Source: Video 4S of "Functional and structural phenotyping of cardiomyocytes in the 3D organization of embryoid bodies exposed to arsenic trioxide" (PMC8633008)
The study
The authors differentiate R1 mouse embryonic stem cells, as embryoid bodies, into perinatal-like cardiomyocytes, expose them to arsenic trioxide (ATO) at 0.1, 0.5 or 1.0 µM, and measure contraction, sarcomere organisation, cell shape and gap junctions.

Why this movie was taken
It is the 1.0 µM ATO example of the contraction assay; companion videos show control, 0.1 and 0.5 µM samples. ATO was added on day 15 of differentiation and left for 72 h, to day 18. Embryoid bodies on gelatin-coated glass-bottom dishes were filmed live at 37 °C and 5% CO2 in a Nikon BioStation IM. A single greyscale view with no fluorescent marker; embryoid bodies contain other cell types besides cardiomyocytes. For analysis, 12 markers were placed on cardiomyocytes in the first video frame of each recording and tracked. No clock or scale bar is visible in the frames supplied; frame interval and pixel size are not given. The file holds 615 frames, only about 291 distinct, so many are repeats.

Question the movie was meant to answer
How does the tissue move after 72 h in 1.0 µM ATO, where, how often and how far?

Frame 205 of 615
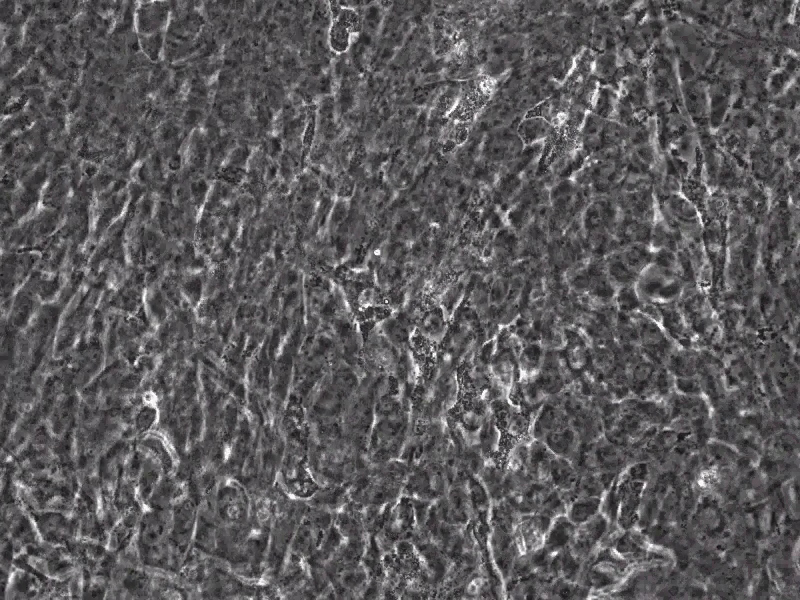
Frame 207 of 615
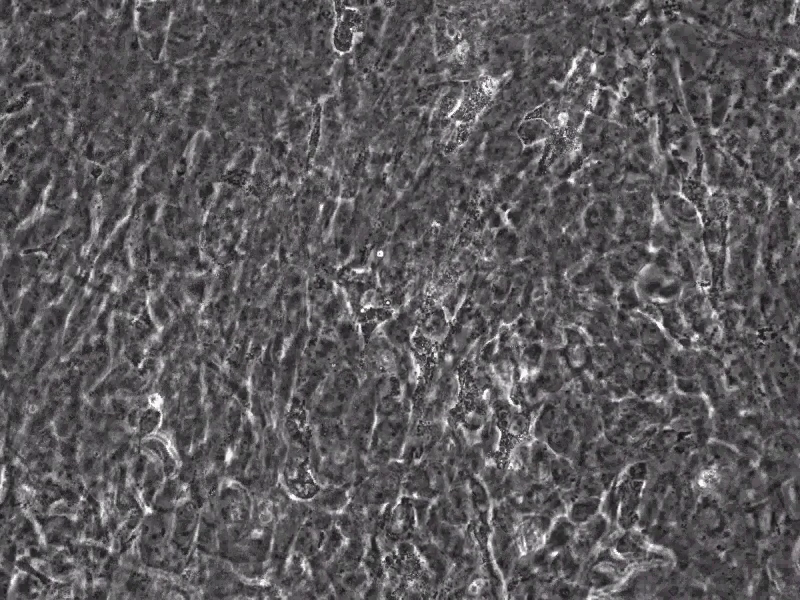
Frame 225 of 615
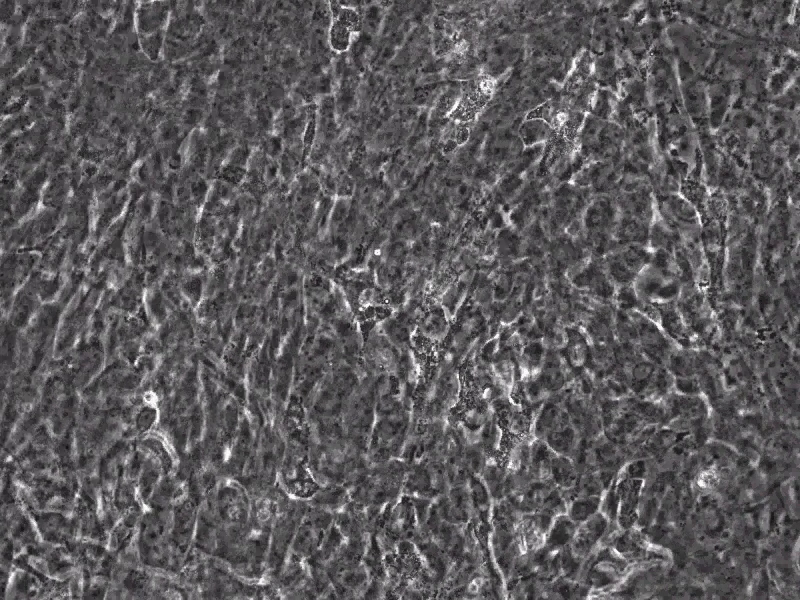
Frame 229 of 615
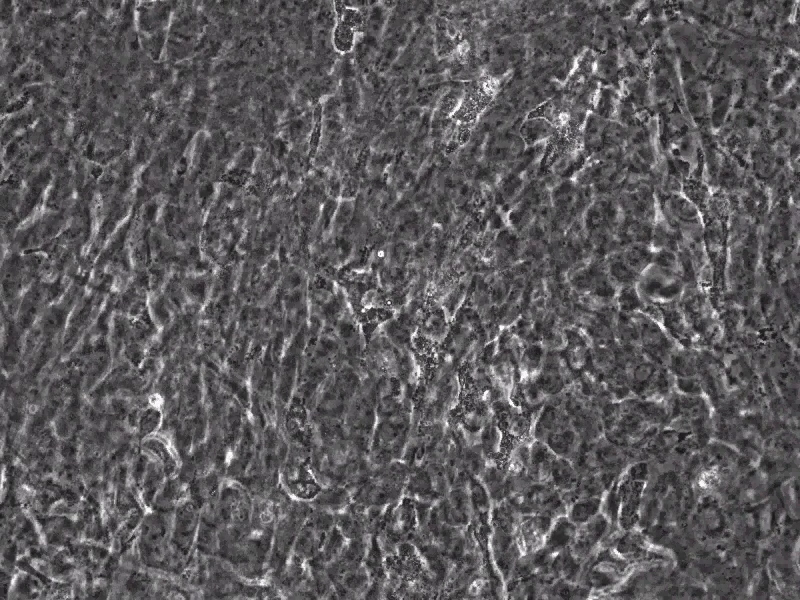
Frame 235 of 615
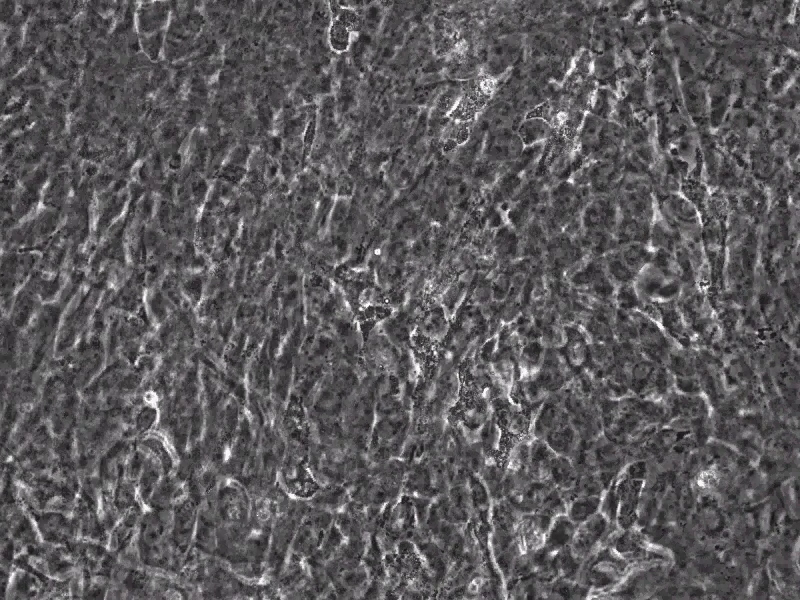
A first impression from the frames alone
Two parts of one continuous sheet contract out of step. Frames: the upper middle and polygonal region contract at 179, 183, 187, 211, 333 and 605 while the elongated cells lie near rest. At 609 the elongated cells move and the upper middle hardly does. The earlier motion analysis gave a leading pattern carrying 58% of the motion and a second carrying 23%, against about 93% in one pattern in the control. Established: gap-junction coupling normally keeps connected myocytes nearly synchronous. Inference: slowed conduction, partial block, or separate pacemakers, possibly from weakened coupling under arsenic. The anatomy of this embryoid body could give the same result, and the 0.1 µM sample also shows more than one pattern.

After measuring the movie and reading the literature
Two heartbeats in one arsenic-treated tissue
In the one 1.0 µM arsenic movie, a patch of lab-grown mouse heart tissue is moved by two beats that drift in and out of step, about 130 against 125 beats, but one sample cannot show that arsenic caused it.

First, what could not be tested: there is no second 1.0 µM movie, no control replicate, no electrical or calcium recording and no clock. So the finding is 1 of 1 movie at this dose, and its cause is untested.

The first reader saw two parts of the tissue beating out of step. They do. Motion was tracked in blocks across the field. Two patterns carry 58% and 22% of the motion, against 93% in one in the control. Re-expressed as two sources, of 296 frames 37 show A alone, 34 B alone and 11 both together. The reader's 7 named frames all fit; 225, 235 and 239 show both. A single fixed delay does not explain the drifting lag.

Counting beats in raw regions, without unmixing, gives 130.3 for the upper middle and 124.9 for both the left edge and the cells round the refractile body. The rhythms slip by about 5.4 cycles, while the two B regions slip by 0.03. Six of six fixed-lag surrogates slip 0.08 or less. One region pair each in control and 0.1 µM slips 0.03 or less; 0.5 µM is undecided. The 0.1 µM movie also has two patterns but traces a clean loop, one rhythm with a delay. Pattern number alone therefore misleads.

Against: only about 2.4 samples per beat, weak or wrong frequencies in many short windows, an unreliable polygonal region, and two model settings that failed with low confidence.

One correction: the elongated cells look carried or stretched toward the left edge rather than clearly contracting. A shortens in two places, upper left and right of centre.

Best explanation: two foci with separate pacemakers in one joined tissue (about 80%, inferred). Slip slows near a quarter-cycle lag, which hints at weak coupling. Occasional dropped conduction into B, about 14%, is not excluded.

Arsenic as the cause is not supported: one sample per dose, and connexins rise. Two ordinary cardiac islands would suffice. The searched text and Fig. 1 report no timing between regions; 12 markers are pooled. Figs 2-5 and the supplementary figures were not opened. The nearest opened paper, from the same group, reports 'one or few small beating foci' after longer 1.0 µM exposure. What is left as new is the measured slip in this one field. Next: clocked calcium or voltage imaging in many control and treated bodies, scored blind.

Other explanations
1. One rhythm with slow conduction and fixed lag: about 3%. It predicts a closed loop and no slip, as in the 0.1 µM movie; not seen here.
2. One pacemaker with intermittent block into B (about one beat in 24 dropped): about 14%. For: B has fewer beats and the lag lingers near 0.25, then slips. Against: slip is spread over all lags and B has its own frequency peak. Smoothing over many beats could hide a sudden drop, so it is not excluded.
3. Capture tearing, repeated frames, drift or compression: about 3%. Against: maps are not horizontal bands, 12 repeated kept frames were left out, and two B regions slip only 0.03.
Causes, on a separate scale, all untested: ordinary anatomy, two cardiac islands joined by other tissue or lying in different layers, about 75%; arsenic-weakened coupling, about 12% (for: large irregular Cx43 foci in Fig. 6; against: connexins rise, a check, and one sample per dose).

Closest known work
PMC4597215 (opened, passages read), the nearest: same group, mouse ES embryoid bodies under ATO for 15 days; at 1.0 µM 'one or few small beating foci' instead of whole-mass contraction. Same: toxicant, dose, several foci. Different: continuous exposure, slower beating, no timing between foci. Left as new: measured slip between two beats in one field after a 72 h exposure.
PMC4710702 (opened, passages read): human iPS cardiomyocyte clusters lose regional calcium synchrony with culture age. Same: regional loss of synchrony, no toxicant. Different: species, readout.
PMC8178324, PMC7552607, PMC3123623 and PMC13271624: not opened, openings only; they concern cardiomyocyte synchronisation and are leads, not tests.

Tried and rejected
A phase model with very tight timing (0.02) gave 137.2 and 137.1 beats and slip 0.09, but with confidence 0.02 for A and far worse fit, so it is rejected as unconverged. One run put A at 0.195 with 120.2 beats, confidence 0.17; also rejected. Fitted waveforms have a false second peak, so shape is not interpreted. Phase of the first pattern explains little of the second in control too (0.20), so this does not discriminate. Neighbour prediction between regions: median R2 0.61 here, 0.95-0.99 elsewhere, but the lowest single pair was at 0.1 µM (0.13) despite slip 0.03, so only supporting. At 0.5 µM an apparent slip of -3.9 comes from a region at confidence 0.71; not accepted, not dismissed. Rate in Hz not derived, no clock. Checks returned nothing; 29 was rerun in lighter form as 36.

